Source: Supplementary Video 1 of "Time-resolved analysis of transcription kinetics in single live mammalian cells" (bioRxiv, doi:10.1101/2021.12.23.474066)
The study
The authors image fluorescently tagged mRNA in live, immortalised mouse embryonic fibroblasts from knock-in mice and develop ways to extract the rates of transcription initiation, elongation and termination for two genes, Actb (β-actin) and Arc.

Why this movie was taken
It is the example recording for Actb, in the cell used for a main figure. The Actb gene carries 24 MS2 binding sites in its 3ʹ UTR. MS2 coat protein fused to GFP (MCP-GFP, with a nuclear localisation signal) binds these sites in the RNA, so a site of transcription in the nucleus can appear as a bright spot over the diffuse GFP background. Cells were starved overnight, then given serum (15% FBS) on the microscope. Single greyscale panel; widefield, 150× objective, 37 °C; maximum projections of z-stacks (0.5 µm steps, 6 µm total). By the methods, one stack every 8 s for about 67 min (500 frames); no clock is printed, and the exact delay after serum is not stated. Scale bar 10 µm.

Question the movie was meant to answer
After serum is added, where in the nucleus is Actb transcription seen, and how does the signal at each site behave over time?

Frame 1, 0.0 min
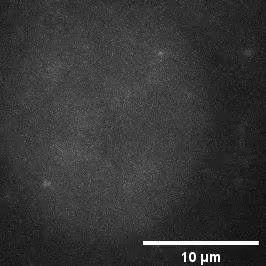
The system is the nucleus of a living mouse fibroblast about to be read out for Actb, the β-actin gene. Free MCP-GFP, held in the nucleus by its localisation signal, makes the diffuse haze about 16 µm across that fades into darker cytoplasm. Because the MS2 sites lie in the 3ʹ UTR, a polymerase is invisible until it has copied the end of the gene. Each nascent RNA then recruits MCP-GFP and stays at the locus until cleavage and release, so a spot's brightness reflects how many polymerases are in that last stretch.

In other fibroblast work, serum activates Rho signalling and actin assembly, freeing MRTF from monomeric actin to accumulate in the nucleus and drive SRF targets (PMC4018493). Starvation keeps this pathway low, and serum tests how each allele responds.

At this moment transcription looks low. Two weak spots rise above the haze, one in the upper part of the nucleus and one near its lower-left border, and a third point in the interior is barely above the noise. They could be alleles carrying a few nascent RNAs or single released mRNAs; only persistence in place will tell. A further faint spot lies several micrometres outside the right nuclear border, so it is cytoplasmic, perhaps an mRNA or background, and not a transcription site. The delay since serum is unknown, so this may not be a true baseline.

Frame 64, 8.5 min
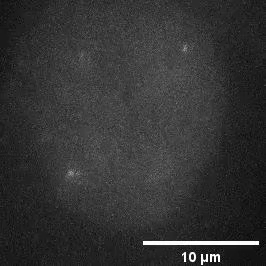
Three Actb copies are in use early, two of them clearly, and they fire with different strengths. The lower-left and upper-right spots keep almost the same spacing while the nucleus shifts about 2 µm, so they are chromatin-anchored transcription sites; released mRNAs would have diffused away. A much weaker interior site flickers between 0 and about 5 minutes, holding a spacing of about 4.6 µm from the upper-right allele, so it is probably a third copy carrying only one or a few nascent RNAs. The spot outside the nucleus is lost within a couple of minutes.

The allele near the lower-left border brightens about twofold within 3 minutes, then stays on. It looks dimmer from about 5 to 8 minutes mainly because its light spreads out; the total falls by only about a fifth. Locus movement, slight defocus or closely spaced sister copies could widen it.

The upper-right allele stays on at first, dims by 4.3 minutes, is undetectable at 5.6, reappears faintly from about 6.5 and is bright again at 8.5. Its total light drops to background instead of spreading, so its last nascent RNAs probably left before new polymerases arrived, as expected for bursting. The interior copy also goes dark near 5.5 minutes and stays dark. Because the lower-left allele keeps most of its signal through this gap, a general shutdown is unlikely, and the differences probably reflect chance promoter events at each locus.

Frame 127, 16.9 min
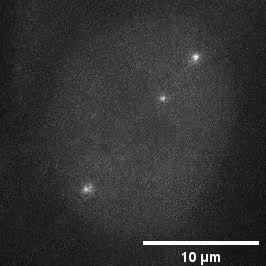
The interior Actb copy, dark since about 5 minutes, now fires strongly, so all three copies are active together. It comes back at about 10 minutes, 4.6 to 4.9 µm from the upper-right allele, the same spacing as its faint early signal. It climbs to a first level by 12 minutes, holds there until about 15, then climbs again, which suggests two steps of polymerase loading. Its fixed spacing makes it a transcription site and not a passing mRNA. Three well-separated sites mean at least three tagged copies; mouse embryonic fibroblast lines are typically tetraploid, with up to four sites seen for another tagged gene (PMC13197786). Replicated sister copies would be unlikely to sit so far apart.

The upper-right allele, after its earlier gap, climbs about fourfold between 8 and 15 minutes, then begins to ease off by 16.9. Polymerases probably entered its 3ʹ stretch faster than finished RNAs left, until release caught up. The lower-left allele also brightens by about 12 minutes and remains on, though still fluctuating and uneven.

All three now fire within a nearly unchanged nuclear haze, consistent with serum raising activation probability while each promoter starts at its own time. Focus may contribute to the smaller brightness changes.

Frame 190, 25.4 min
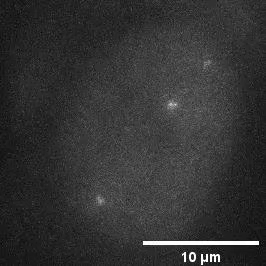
The three Actb copies now trade places, each running its own burst under the same serum signal. The upper-right allele declines first, falling steadily to about a fifth of its peak by 22 to 24 minutes, but it never goes dark and begins to edge up again by 25. Its gradual loss suggests that initiation slowed while polymerases already in the 3ʹ stretch finished and released their RNAs, leaving a low level of firing.

Meanwhile the lower-left allele rises to the strongest signal of the recording near 20 minutes, then loses about two thirds of it by 25.4. The interior copy strengthens until about 18.5 minutes and holds a high level, so it becomes the brightest as the others fall. Bleaching or a general shutdown would dim all three, and the nuclear haze hardly changes, so control is probably local to each promoter. Spacings stay nearly constant as the nucleus drifts, confirming anchored loci.

From about 17 to 24 minutes the lower-left site is elongated and often shows two points about 0.5 µm apart. The elongation keeps its direction from one z-stack to the next, for a minute or more, and is stronger than at the other two sites, so movement within a single stack cannot explain it. This favours closely spaced sister copies, or an extended locus, although the two points are barely resolved.

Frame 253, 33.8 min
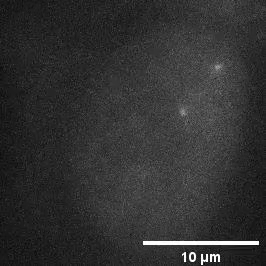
The lower-left Actb allele empties while the upper-right one starts a new burst. The lower-left signal holds at a low level, with a small rebound near 28 to 29 minutes, falls sharply at about 30.5, leaves a trace and is undetectable after about 32. Its last nascent RNAs were probably released without new polymerases replacing them. Focus loss at that end of the nucleus is possible, but the other two sites remain compact, which favours a real pause.

The upper-right allele, weak at 26.9 minutes, is bright by 29.5 and then loses about half its peak by 33.8. This is its second recovery from a low, so the locus remains competent between bursts and its promoter probably reactivates repeatedly. The interior copy reaches its highest total signal near 26.5, then fades in steps to a little over a third of it by 33.8. The haze loses only a few percent over these minutes, so bleaching cannot account for the fade.

The interior site looks stretched or double in many stacks between 25 and 26.8 minutes, at its brightest, and compact by 27. The shape carries over between neighbouring stacks, so it is not only movement within one stack; two sister copies firing together are possible, but the points are too close to be sure.

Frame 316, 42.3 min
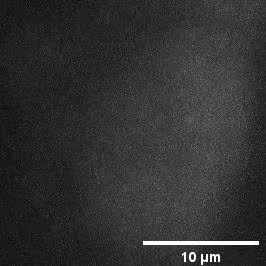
Actb transcription winds down at all three copies, leaving only a weak signal at the interior one. The lower-left allele stays off. The interior allele dims first, distinct at 35.2 minutes and faint from 36.7 to about 40, but it is not lost: it recovers slightly near 41 and is still just detectable at 42.3, at its usual place. The upper-right allele weakens and spreads from 36.7, is barely visible at 39.5 and is lost by about 41. This staggered decline suggests that fewer polymerases entered each 3ʹ stretch while the remaining RNAs were finished and released, with the interior promoter still loading an occasional polymerase.

The nuclear MCP-GFP haze holds steady, so bleaching or reporter loss alone is unlikely. Focus drift could contribute, since the spots blur as they fade. In other fibroblasts, serum induction of MRTF targets falls back to basal within 2 hours even though MRTF-A stays nuclear for 6 to 8 hours (PMC4963197), so a waning response would not require MRTF to leave the nucleus. A shared decline of this kind is plausible here, but independent pauses could also overlap; renewed firing would favour the latter.

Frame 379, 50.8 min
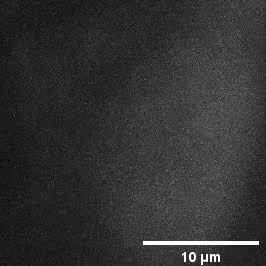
The Actb copies fall nearly silent, and a shared decline now looks at least as likely as three pauses that happen to overlap. The interior allele keeps a weak, anchored signal until about 44 minutes, probably its last few nascent RNAs, and only a trace is left by 45. Because it stays in place for several minutes, a free mRNA is unlikely. After that no strong site appears. A very faint point near the upper-right nuclear border between about 48 and 50 minutes may be the upper-right allele carrying one or two RNAs, or a single mRNA held there. The lower-left allele has shown nothing since about 32 minutes.

In other cells, most genes are transcribed at about 3.5 kb per minute (PMC4072947), so polymerases should cross a gene as short as Actb in a minute or two, and hidden upstream polymerases cannot explain several nearly blank minutes. Initiation has probably become rare at all copies, consistent with a fading serum response, although no regulator is imaged here.

The MCP-GFP haze keeps its brightness as the nucleus drifts about a micrometre, so the reporter remains available. Defocus could still hide weak sites, and long independent pauses remain possible.

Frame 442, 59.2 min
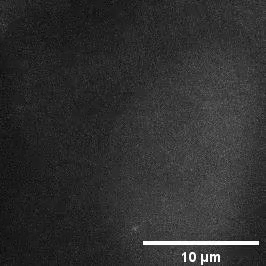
One Actb copy has started firing again, so the long silence was not a permanent shutdown. No copy shows a convincing site from about 51 through 56.4 minutes. A faint spot then appears near the lower-left nuclear border at about 57, gains most of its brightness within roughly a minute and is still there, slightly brighter, at 59.2. A free mRNA would probably have diffused away, so this is most likely the lower-left allele, undetected since about 32 minutes. With the other copies dark, spacing cannot confirm its identity, but the spot lies within about 2 µm of where the nucleus's own drift should have carried that allele.

Its growth suggests that newly initiated polymerases are reaching the 3ʹ stretch faster than finished RNAs leave. The signal stays several times weaker than this allele's early burst. The promoter therefore probably remained competent through roughly 25 minutes of apparent silence.

The serum drive may have waned, making initiation rare without abolishing it. The haze has lost only part of its brightness, enough MCP-GFP remains to reveal a site, and so bleaching alone cannot explain the blank period, though defocus may still hide weak activity elsewhere.

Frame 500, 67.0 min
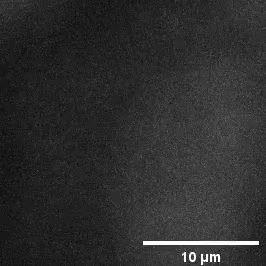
The reawakened Actb copy, probably the lower-left allele, sustains a small burst and then fades almost completely. Its signal is strongest near 59.2 minutes, settles slightly lower and stays clear until about 64.5, then weakens, with a trace still present at about 66. The spot therefore lasts about nine minutes, moving with the nuclear border by less than a micrometre, which strengthens the case for an anchored locus over a free mRNA. Probably a few polymerases, loaded over several minutes, passed through the 3ʹ stretch and released their RNAs, with too few replacements at the end. The recording stops before it is clear that this copy has gone fully silent.

The other copies show no convincing site. Compared with the strong, overlapping bursts before 35 minutes, this single weak one fits a waning serum response that leaves promoters able to fire, but rarely. The nuclear MCP-GFP haze remains, though bleaching and defocus could make late bursts look weaker. MRTF–SRF involvement remains untested here.

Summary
Actb transcription in this fibroblast nucleus ran as separate bursts at three anchored gene copies, then became rare. MCP-GFP marks an RNA only once polymerase reaches the 3ʹ UTR, so each spot reports polymerases in the final stretch and RNAs not yet released. In the first 5 minutes the lower-left and upper-right alleles were active and the interior copy fired very weakly; near 5.6 minutes the last two went dark. The upper-right allele recovered by 8.5, the interior copy re-fired strongly from about 10, and all three were on at 16.9. They then diverged: the upper-right allele peaked near 15 and sank to about a fifth by 23, the lower-left peaked near 20 and was undetectable after about 32, the interior copy was strongest near 26.5, and the upper-right rose again by 29.5. By 42.3 only a faint interior signal was left, lost by about 45. Apart from a doubtful trace at the upper right near 48–50, nothing fired until about 57–66, when probably the lower-left allele gave a weak burst. In other fibroblasts serum-induced MRTF–SRF target transcription is transient although MRTF-A stays nuclear for hours (PMC4963197); neither factor was imaged here.

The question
The movie answers partly. It clearly shows where Actb was transcribed: at up to three fixed nuclear sites, one near the lower-left border, one at the upper right and one in the interior about 4.5–5 µm from the upper-right site (16.9 and 33.8 minutes). Each signal rose, fluctuated and fell on its own schedule, with pauses and restarts (5.6, 10, 29.5 minutes), followed by near-silence (50.8) and one late weak burst (59.2). It cannot show that serum caused this, because the delay is unknown and no unstimulated cell is included. The haze dims only modestly, so bleaching explains little of the late decline, but focus drift could add to it, and spot brightness alone does not give initiation, elongation or release rates.

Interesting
1. Three well-separated sites imply at least three tagged Actb copies, probably from polyploidy: mouse embryonic fibroblast lines are typically tetraploid (PMC13197786), and the Arc cell in the companion movie shows four sites. I am confident of the copies, fairly sure of the cause; a fourth copy may have stayed silent here. DNA FISH for Actb with chromosome paint, plus DNA content, in the same cell would test it.

2. One copy, probably the lower-left allele, fired weakly after about 25 minutes of apparent silence. This could mean a long-lived inactive promoter state that stays competent, or simply rare initiation as the signal wanes. I am confident of the burst, moderately sure of the allele, unsure of the mechanism. Tagging the locus in a second colour, imaging MRTF alongside, and giving a second serum pulse would help separate these.

3. Two sites looked double when bright (lower-left from about 17 to 24 minutes, interior near 25–26.8). The lower-left elongation kept its direction over many successive z-stacks, so movement within a stack is not enough to explain it; replicated sister copies firing together, or an extended locus, are possible. My confidence is moderate for the lower-left site and low for the interior one. Faster volumetric imaging with an S/G2 marker would distinguish them.

